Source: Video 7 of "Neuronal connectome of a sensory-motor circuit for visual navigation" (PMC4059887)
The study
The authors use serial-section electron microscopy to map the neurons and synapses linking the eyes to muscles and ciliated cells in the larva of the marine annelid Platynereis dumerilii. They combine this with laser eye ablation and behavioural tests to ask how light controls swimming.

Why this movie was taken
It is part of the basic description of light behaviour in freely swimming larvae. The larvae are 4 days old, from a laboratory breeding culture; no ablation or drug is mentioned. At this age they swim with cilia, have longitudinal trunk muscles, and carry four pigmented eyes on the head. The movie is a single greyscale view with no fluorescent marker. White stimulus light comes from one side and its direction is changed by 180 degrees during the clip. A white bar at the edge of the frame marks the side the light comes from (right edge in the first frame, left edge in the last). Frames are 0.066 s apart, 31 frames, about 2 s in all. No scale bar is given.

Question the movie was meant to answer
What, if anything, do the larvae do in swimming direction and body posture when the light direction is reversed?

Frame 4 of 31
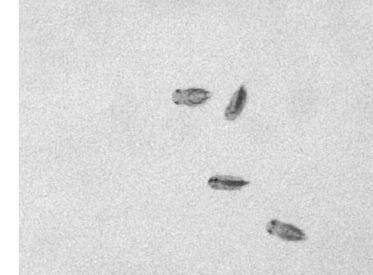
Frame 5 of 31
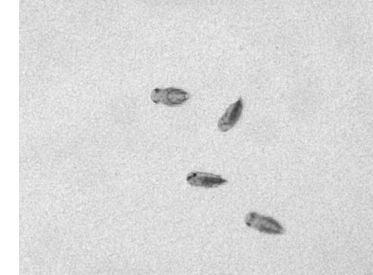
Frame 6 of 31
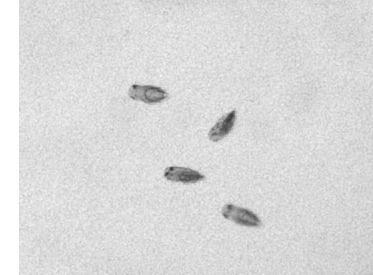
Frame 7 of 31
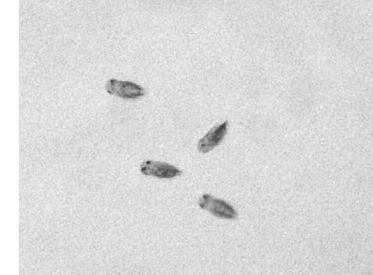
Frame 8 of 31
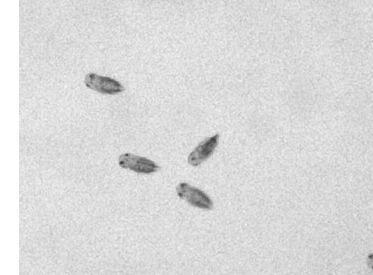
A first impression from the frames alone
One delayed steering rule could explain the slow start, the overshoot and the counter-turn. Seen: turning starts slowly when the larvae face the source, reaches 20-25° per interval near broadside, and is still near that rate at the escape heading. It dies away only 40-60° beyond it, then reverses. Inference: these phases fit a turning rate proportional to the left-right light difference about 0.25 s earlier (roughly four frames). That difference is smallest facing toward or away from the source and largest at broadside. A rough calculation of gain times delay, from the observed rates, gives about 1.5. In standard delayed-feedback theory this is well inside the oscillating range and close to the stability limit, so the larvae should weave about the escape axis. The middle larva's second, smaller crossing in frames 30-31 fits. This reduces the need for separate explanations of overshoot and correction, although muscle relaxation could supply part of the delay. Two tracks and visually estimated angles make this a hypothesis.

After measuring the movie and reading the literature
Fleeing worm larvae overturn, then steer back
After the light flips sides, both larvae that could be followed long enough turned past the escape direction, by 40 and 76 degrees, and then bent back; one exact fixed delay does not explain this, and this clip cannot decide between slow feedback steering and a timed bend.

What would decide the mechanism cannot be done here: switching the light off mid-turn, changing beam angle, and following many larvae. The result is therefore a measured behaviour with an open cause.

Four-day larvae were fleeing light when it moved to the opposite side, between frames 3 and 4. Both larvae that could be followed past the escape heading (2 of 2) were still turning about 20 degrees per frame as they reached it, stopped 40 and 76 degrees beyond, then bent and turned back; one of the two recrossed. A slow drift in the same direction preceded the light change.

The proposed single delay of about 0.25 s does not hold. The best delay is 0.20 s in one larva and nearly 0.4 s in the other, and it lengthens from turn to return in both. Gain times delay is about 1.1 and 1.7-1.9, on both sides of the stability limit. Run forward, a pure delay misses by about 20 degrees even in the larva it was fitted to. A response that builds and fades gradually misses by 4-5 with the same number of parameters, and such a response, analysed the same way, imitates a delay of about four frames. Body curvature and turning rate change together, while curvature follows heading by several frames. One larva at an angle to the light turned the opposite way, gradually. Two held larvae with one side's eyes removed took tenths of a second to bend and stayed bent.

Other results go against gradual feedback. A timed bend and counter-bend fits both larvae better even after penalising its extra parameters, and predicts a third, unfitted larva to 4 degrees against 14. Feedback settings from one larva predict the other only to about 31 degrees, and barely beat constant turning for the oppositely turning animal. Axial roll is also unmodelled: the recrossing happens nearly side-on. I put gradual feedback at about 45%, a timed bend at 35%, roll at 14%, one shared delay at 5%.

In Video 6, three of four younger larvae overshoot by 20-28 degrees, but their paths also weave before the light change.

The paper reports the turn, the bending and graded left-right comparison; neither its text nor Figures 6, 7 and both Figure 6 supplements show turn dynamics after reversal. Lag- and delay-driven instability is established theory, shown in a fish and modelled in algal phototaxis. What is left as new is the measured overshoot and return in two larvae.

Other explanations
1. Timed bend then counter-bend set off by the switch: about 35%. For: best fit of A and B jointly (9.7 and 9.6 deg), best prediction of D (3.9), lowest AICc. Against: 6 free parameters; A, B and D have similar headings, so a common clock time course is hard to tell from common feedback; A's and B's own pulses cross-predict only to 19 deg; F needs the sign set by its heading and is still missed by 14.6; E is missed by 10.3. Bends in the held one-side-ablated larvae last to at least frame 150 of Video 10, about 5 s, so bends are not always brief; those animals are younger and operated.

2. One shared pure delay, as proposed: about 5%. Shared closed-loop error 32 and 35 deg, D missed by 31, F by 53; no consistent delay, which is the reader's own refutation test. For it: each larva's open-loop R2 is 0.7-0.8, and it once predicted F better than lag.

3. Axial roll or helical swimming as main cause: about 14%. For: drift precedes the switch, A's recrossing occurs nearly side-on, Video 6 larvae weave before the switch. Against: large curvature matched to rate during turn and return; B stays with both eyes visible.

4. Artefact: below 1%. Clean outlines, steady speed, course within about 9 deg of heading.

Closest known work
Nearest by phenomenon: PMC4059887 (opened): same movie, turn and bending from light imbalance. Left as new: measured overshoot and return, and the test of a delay account.
Nearest by theory: PMC12582295 (passages opened): Danionella speed control by one delay equation, damped oscillation for 1/e < gain x delay < pi/2, unstable above. Same theory; different animal and variable, and the delay was measured.
PMC7616094 (passages opened): Chlamydomonas phototurns modelled with response time, adaptation time and an added time delay, including unstable alignment at excessive response strength. Same kind of lagged steering; differs in rotating cell, flagella, no bending.
PMC2781859 (passage opened): a transduction delay of half an axial rotation would reverse phototaxis.
PMC6019069 (opened): Platynereis light circuits; matched passage is on UV avoidance, not turns.

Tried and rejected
First linking failed on too small a gate; its crops were discarded. Fits from the switch itself gave unstable results because headings lie near the unstable 180 deg point; replaced by fits from frame 12. A preferred-heading offset rescued the shared fit only at 48 and 19 deg and was rejected. Saturating and asymmetric lag models did not improve the fit. First Video 6 tracking jumped between larvae and was redone. In my first draft I gave lagged feedback 65% and left out that the timed pulse predicts larva D better; both are corrected here.

